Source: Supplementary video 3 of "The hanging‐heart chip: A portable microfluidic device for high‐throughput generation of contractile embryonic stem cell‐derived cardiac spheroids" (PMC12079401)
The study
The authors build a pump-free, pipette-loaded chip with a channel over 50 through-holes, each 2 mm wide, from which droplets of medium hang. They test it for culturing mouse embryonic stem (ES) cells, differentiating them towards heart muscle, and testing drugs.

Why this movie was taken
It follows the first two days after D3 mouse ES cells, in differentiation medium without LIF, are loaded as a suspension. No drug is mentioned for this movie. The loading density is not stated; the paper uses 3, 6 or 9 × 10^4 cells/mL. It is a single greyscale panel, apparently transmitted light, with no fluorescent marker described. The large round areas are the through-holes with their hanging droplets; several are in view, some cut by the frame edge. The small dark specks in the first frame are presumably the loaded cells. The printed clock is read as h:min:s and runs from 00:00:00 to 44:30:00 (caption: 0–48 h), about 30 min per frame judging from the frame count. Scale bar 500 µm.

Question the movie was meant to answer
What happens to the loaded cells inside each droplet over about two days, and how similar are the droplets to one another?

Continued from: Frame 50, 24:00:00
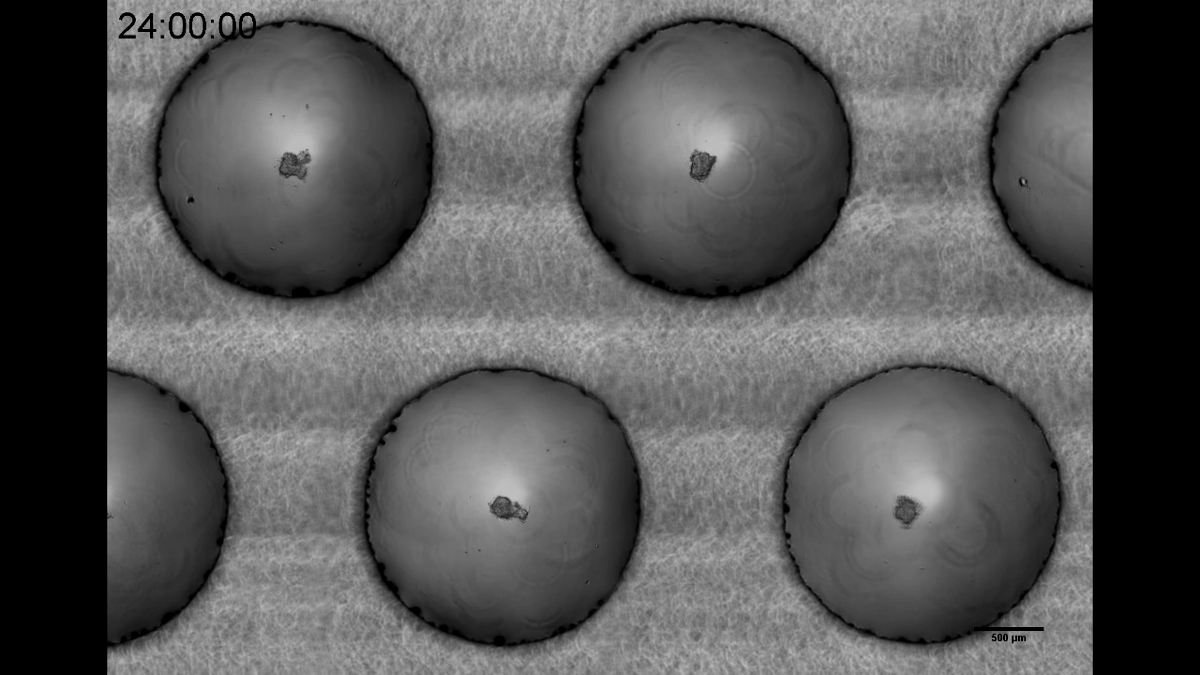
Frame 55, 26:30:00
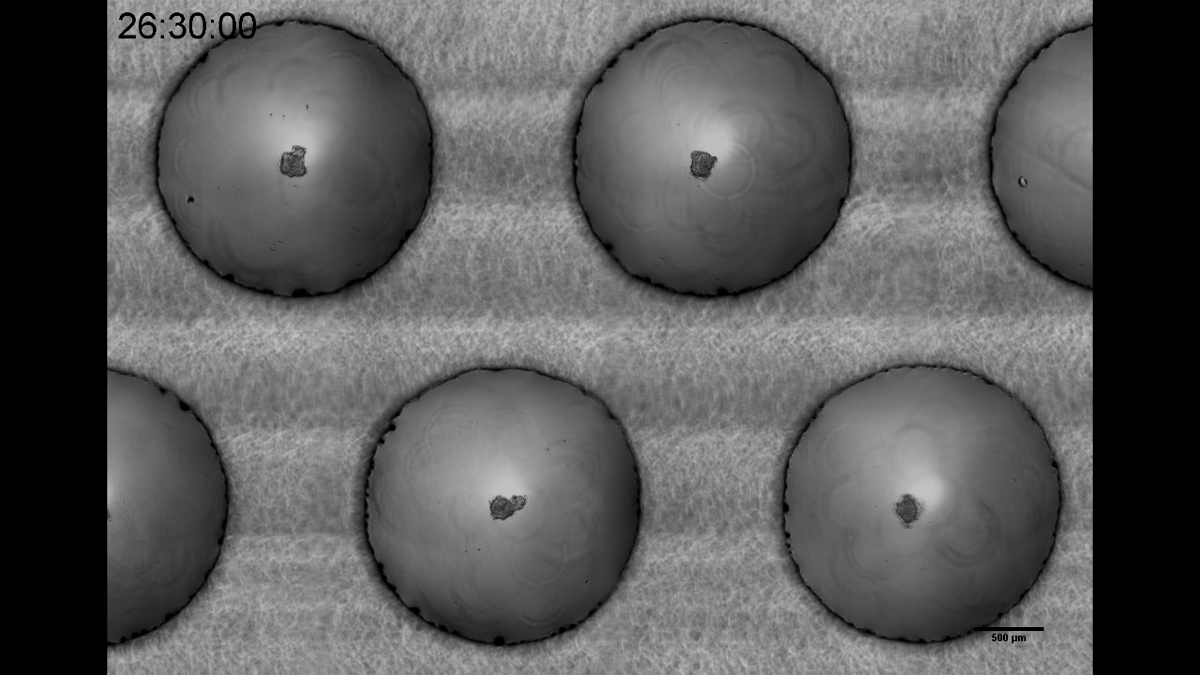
The aggregates keep rounding slowly while they are carried around as whole bodies, and their cores begin to darken. In the upper left one, the notch between the knob and a short projection beside it fills in by about 25:30, leaving a blockier core. The knob stays distinct on top, with a ragged end that bends over by 26:30. Concave corners probably fill first because cells there gain neighbours without leaving the aggregate, although rotation or tilt may hide part of the notch.

The lower middle tail swings progressively from below to above the body's horizontal axis, keeping its lobes and a total length near 0.3 mm. This looks like passive turning, with the neck's contacts holding. The upper middle body becomes squatter but keeps a corner, and the lower right one changes little.

No aggregate enlarges in outline, yet each core passes slightly less light, about 46% of the background on average against 52% at 24:00. The tissue may be thickening in depth. The dark share of each droplet falls by up to about half, so the drop surfaces are probably flattening, for example as water evaporates, but a focus change remains possible.

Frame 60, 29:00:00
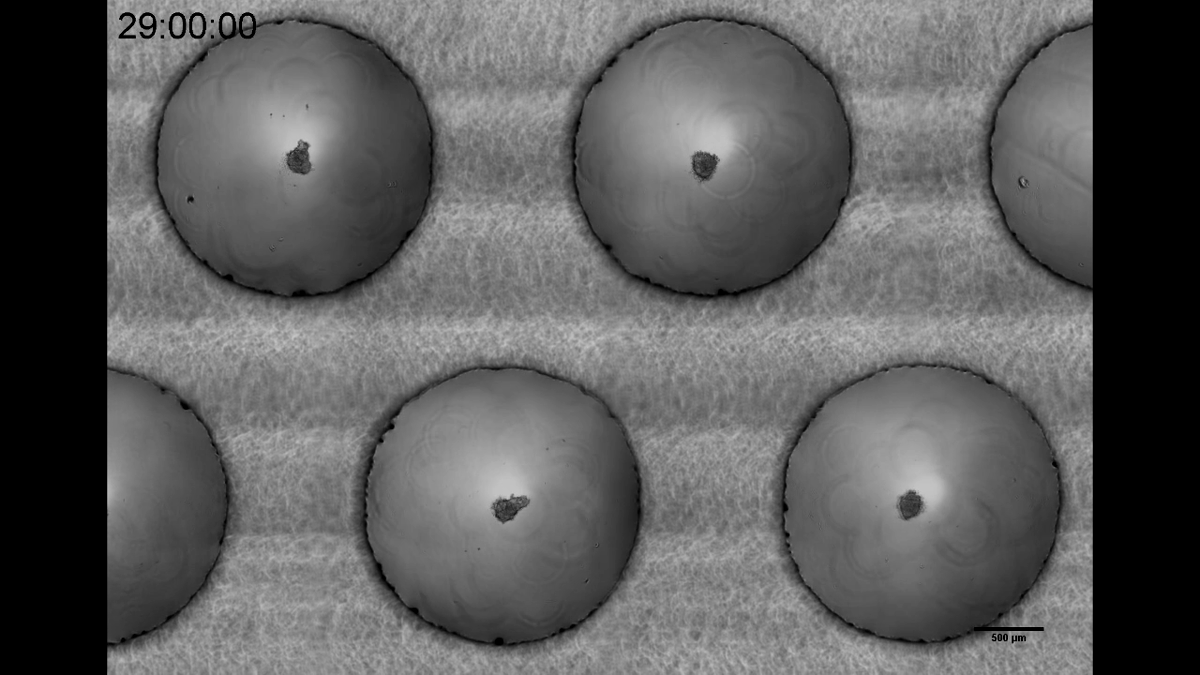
The aggregates are still rounding, their small projections are joining the cores, and all four are becoming more opaque. Light passing the cores falls from about 46% to 38% of the background in 2.5 h while their outlines stay the same size. The bodies are therefore probably thickening, by rounding up from flat discs, by division or both; denser contents could also contribute.

The lower right body shows the loss of a projection best: its pale lower nub shortens until, by 28:30, the outline is nearly compact, with its length down from about 0.25 to 0.23 mm. The upper middle one has less prominent corners but still shows one in some frames, so viewing angle matters. Surface cells there are probably trading free surface for cell contacts, although tilting could hide a nub.

The larger arms resolve more slowly. In the upper left aggregate, the knob thins and bends around 27:30-28:00, then becomes a short stub on a pear-shaped body, so cells may be feeding into the core through a widening neck. The lower middle tail swings down and back up, passive rocking rather than steady turning, and stays attached at a total length near 0.3 mm, though its neck is less pinched.

The two simpler bodies are therefore ahead of the two armed ones, suggesting that early shape sets rounding time. Any proliferation causes no enlargement in outline.

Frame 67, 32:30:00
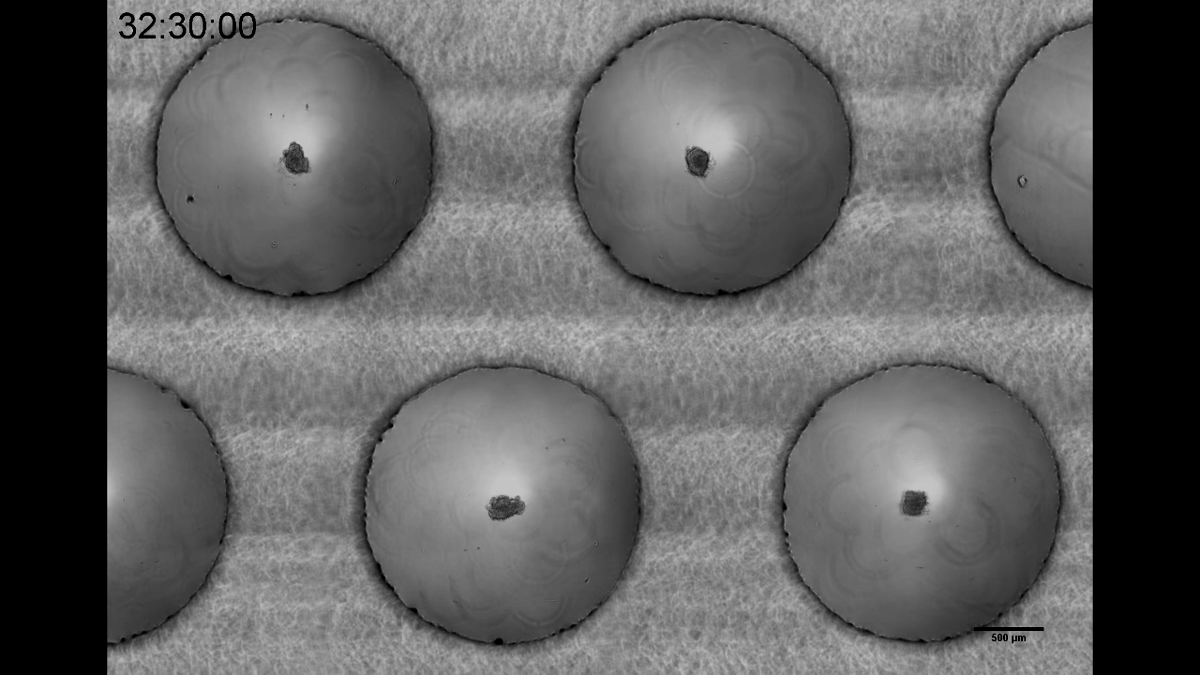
The aggregates are still rounding slowly, mostly by absorbing what remains of their arms, while their cores go on darkening. Only about a third of the background light now passes them, with no wider outline, so they are probably gaining depth. Mammary cell aggregates likewise start as discs or sheets a few cells thick and thicken between 24 and 48 h (PMC6361217).

In the lower middle one, the tail comes to lie almost in line with the body and its neck fills in, leaving a blocky, lobed mass still about 0.28 mm long. The neck has widened without shortening the whole, as expected if surface cells fill the concave junction before the arm is drawn in. In the upper left one, the knob shrinks to a stub by about 30:30, briefly looks broader and flatter at 32:00, then tapers, so part of this change is probably tilting.

The upper middle body looks slightly oval and the lower right one squarer. Pale, grainy material fringes the denser cores, especially in the upper two. It could be loosely attached, shed or dying cells, and need not be a differentiated outer layer. All four bodies remain about 0.2-0.3 mm across, with no clear net growth in outline.

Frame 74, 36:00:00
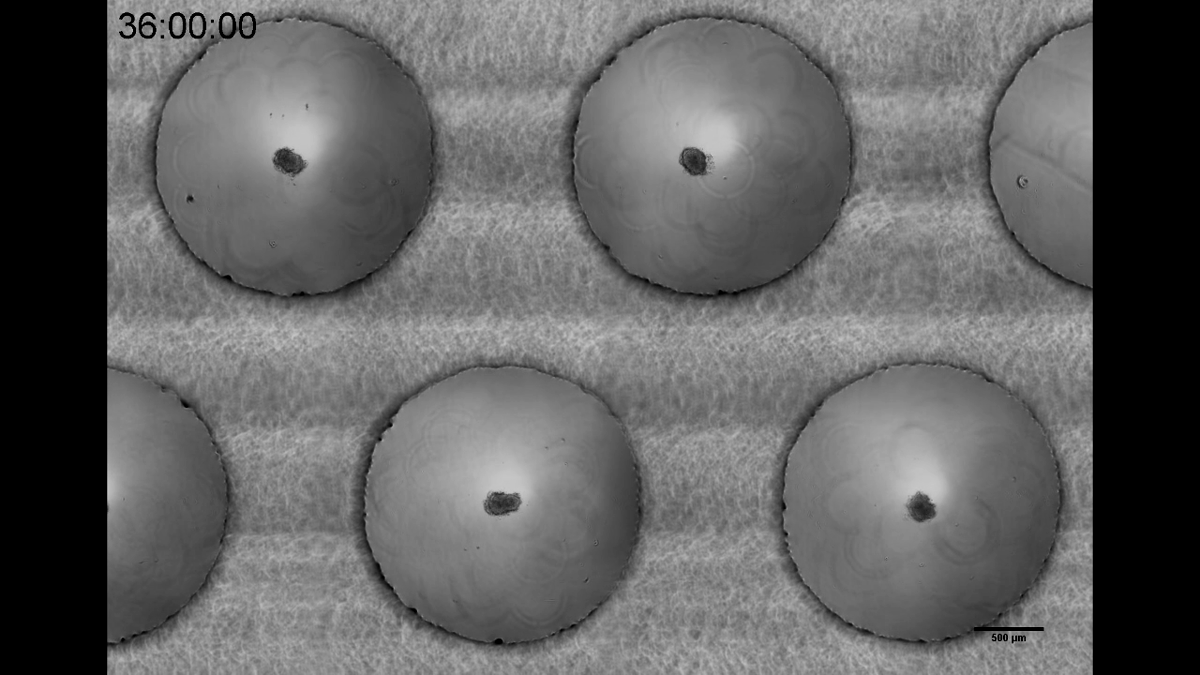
The upper left aggregate has nearly absorbed its last arm, so all four bodies are now compact, though not yet equally round. It still shows a tapered stub until about 35:00-35:30, then appears as a blunt oval roughly 0.25 by 0.19 mm. Cells at the stub have probably moved into the core under tissue surface tension, but the long axis also swings in the last frame, so the apparent speed of that final step may be partly rotation or tilt.

The lower middle aggregate is now a smooth-sided, blunt bar, still about 0.28 mm long. Its neck has nearly disappeared, so former arm and core are becoming one tissue; it remains the most elongated, as its long tail would predict.

The lower right body drifts and turns, changing from square to irregularly round with a ragged edge. Pale grains persist around several cores, notably beside the upper middle one, which fits incomplete incorporation or shedding of cells. The cores darken a little further, but more slowly than before 32:30. Outlines barely widen, so any added cells would have to lie mainly in depth.

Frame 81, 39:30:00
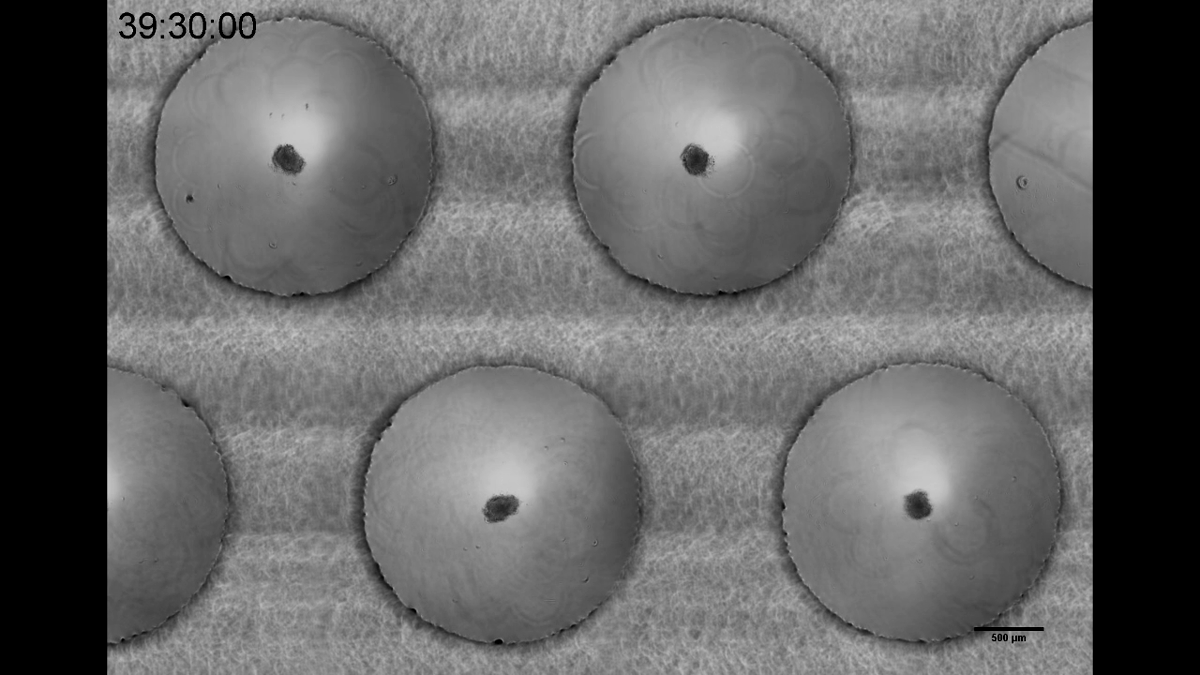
The aggregates are finishing the change from joined lobes to single rounded bodies, and the late-rounding lower middle one is catching up. Its blunt bar turns by about a quarter of a right angle, mostly by 37:30, and then holds that direction while its corners appear to soften towards an oval. Its length stays near 0.28 mm while its middle looks slightly thicker. Cells are probably still moving from the ends toward the waist under tissue surface tension, although tilt could add to the effect, and the edges of all the bodies are losing sharpness, which would hide small lobes.

The upper left body remains a blunt oval after rocking between frames, and no arm reappears. That supports real absorption of its stub rather than a favourable viewing angle. The upper middle one stays a short oval, about 1.2 times as long as wide, while the lower right one mainly turns and stays somewhat angular.

The droplets are therefore converging on one compact aggregate each, despite different starting shapes. Grainy edges persist, so the surface cells are not yet a smooth layer. Any proliferation still produces no clear increase in projected size.

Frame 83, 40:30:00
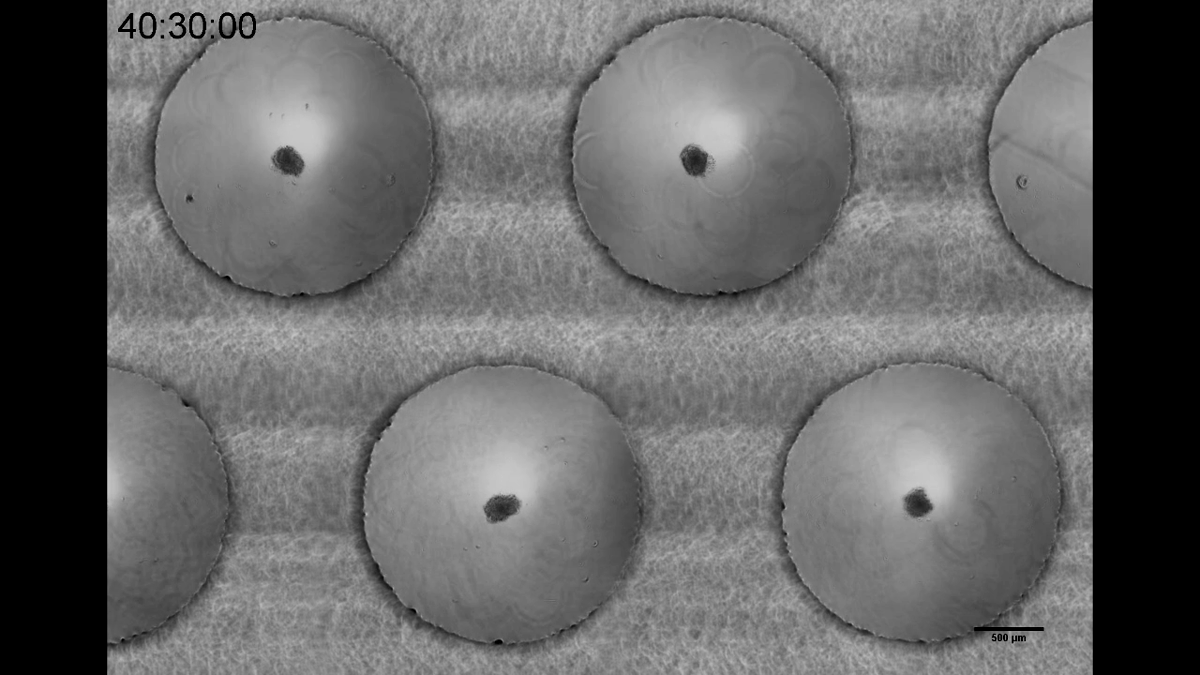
The aggregates keep their form over this hour, with no clear new rounding, fusion or growth, so the cell rearrangements that remain are probably slower than one hour can show. The four bodies stay about 0.2-0.28 mm across and hold their places at the bottom of the drops. The lower right one turns slightly, which alters its angular outline, while the lower middle one still looks like a blunt oval at this soft focus.

The upper middle body stays a little longer than wide as it turns. A pale, grainy fringe persists along one flank of its dense core in every frame. Those cells are either loosely attached or shed, perhaps dying, and have settled alongside at the lowest point of the drop; the core's small turn is not enough to tell which. Either way, the core and the fringe have not become one tightly bound tissue.

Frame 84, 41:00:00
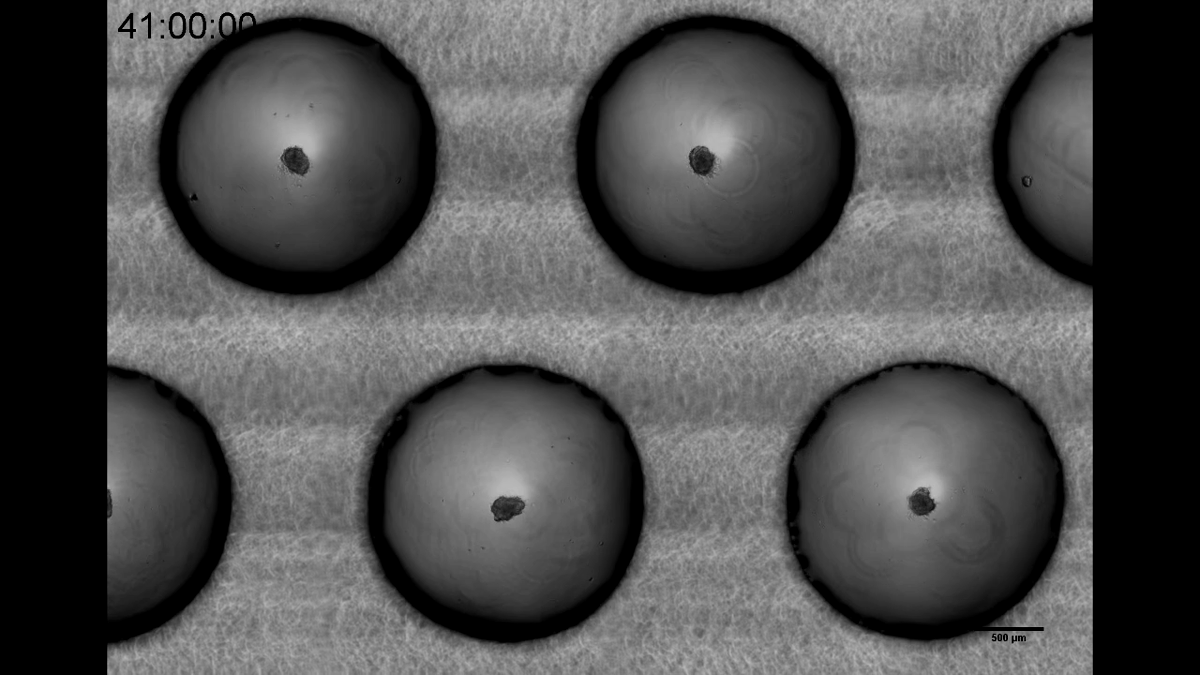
The aggregates survive an abrupt change in the liquid that holds them, the third and strongest after 17:00 and 24:00. Within half an hour every droplet gains a thick dark rim while the chip surface between them keeps its brightness, which fits drops that now bulge more steeply and bend light away at their edges. Medium was probably topped up, since the field also shifts by about 30 µm as if the chip had been handled, and the paper's medium-exchange video shows drops darkening at their margins as medium goes in. The movie does not show the addition itself and focus may contribute. The lower right droplet has the thinnest rim, so the droplets may not have swelled equally despite sharing a channel.

Each body stays whole, central and 0.2-0.25 mm across, so its cell contacts and gravity's centring both hold. The loose grains beside the upper cores now look sharper, but similar grains already lay there before the change, so they need not be newly shed. The sharper view shows a lobe at one end of the lower middle aggregate and a nub at the other, so its rounding is incomplete, although it may also have turned. The shift brings the edge of a probable aggregate into view in the cut-off lower droplet.

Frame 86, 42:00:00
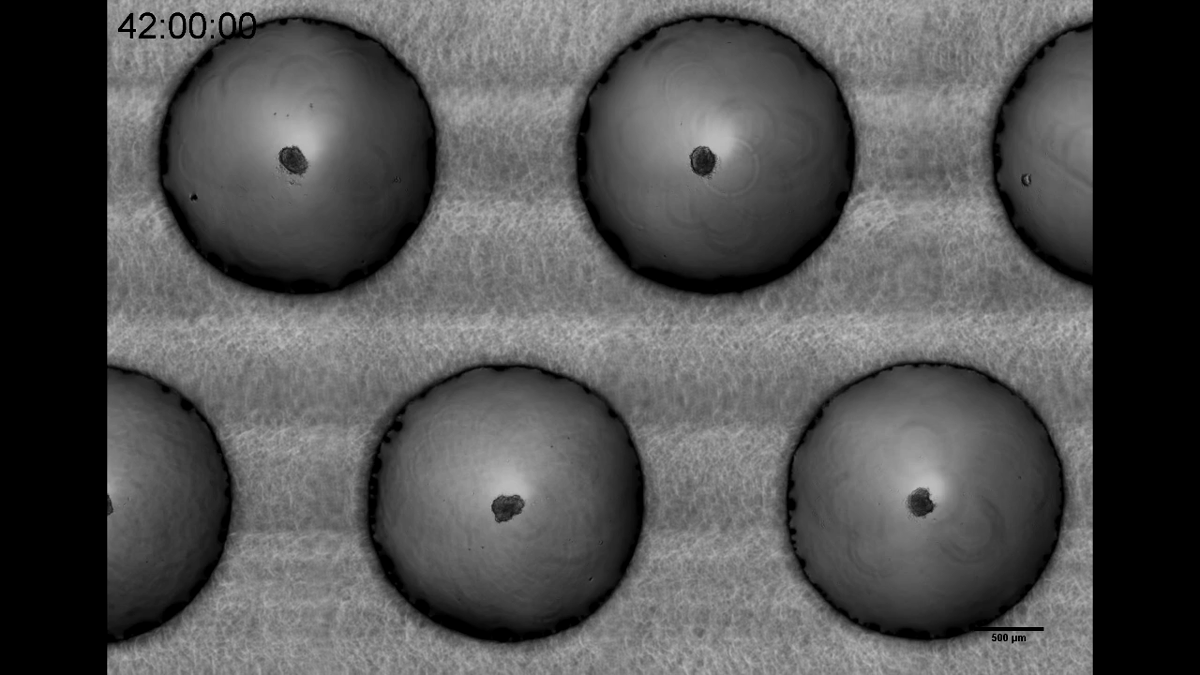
The aggregates stay whole and central, at about 0.2-0.25 mm across, while the drops around them relax. The dark rim narrows steadily in every droplet by 42:00. The drops are probably flattening again as medium evaporates or redistributes through the shared channel. A gradual decay after a sudden onset, similar to those after 17:00 and 24:00, fits added medium better than one focus step, although focus drift remains possible.

The lower middle aggregate becomes stubbier but keeps a lobe at one end, so either slight turning or slow absorption could explain its outline. The lower right one looks less spiky at its edge, and the upper two remain short ovals.

Several specks around the upper left core hardly move in an hour, whereas the loaded cells gathered within 2.5 h, and some lay in the same places before 41:00. They are probably stuck at an interface, or are not in the drop at all, rather than freshly shed cells.

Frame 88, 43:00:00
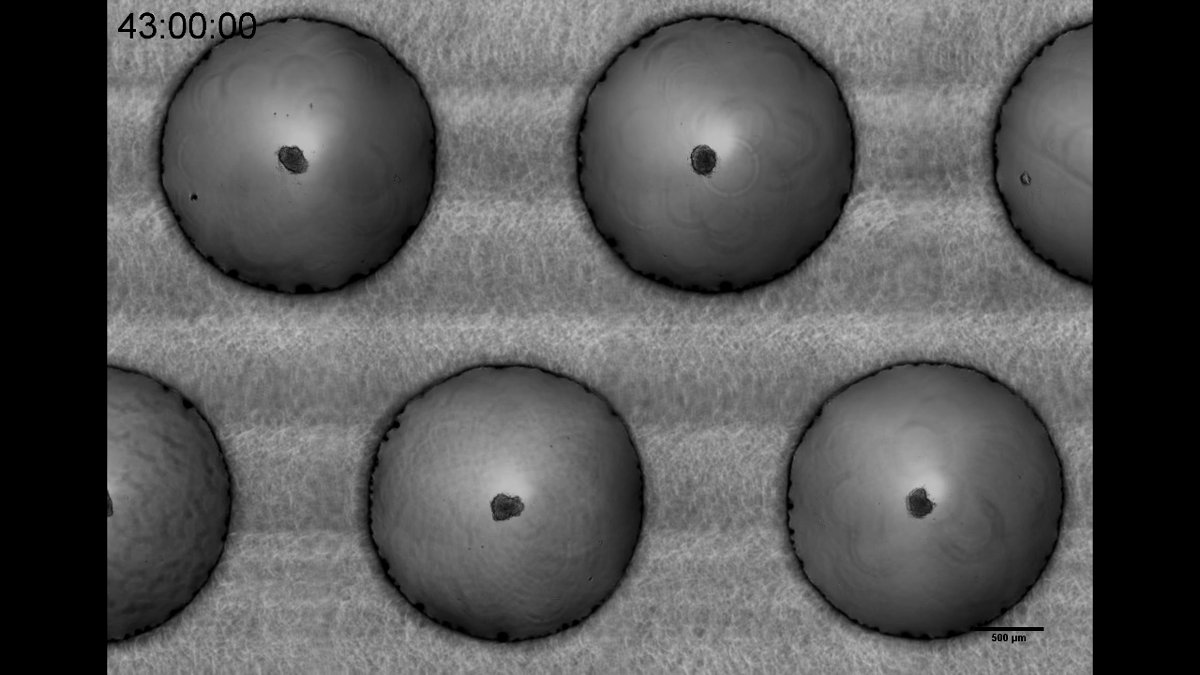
The aggregates stay whole and cohesive, with no clear new fusion or growth, and this hour shows mainly small turns of each body. The lower middle one rotates slightly, so its blunt lobe now points more sideways. The lobe keeps its form during the turn, so the recent stubbier outline owes at least something to viewing angle, and cell rearrangement there is still incomplete. The upper left oval also tilts a little, and the upper middle one stays short and nearly round. All four remain about 0.2-0.25 mm across at the droplet centres, while the specks near the upper left core again stay put.

The dark rims keep thinning in every droplet, consistent with drops still flattening as liquid evaporates or redistributes. The cut-off lower droplet becomes progressively mottled across its area, perhaps from condensation on a nearby surface in the light path. Its texture is therefore poor evidence of anything its cells are doing.

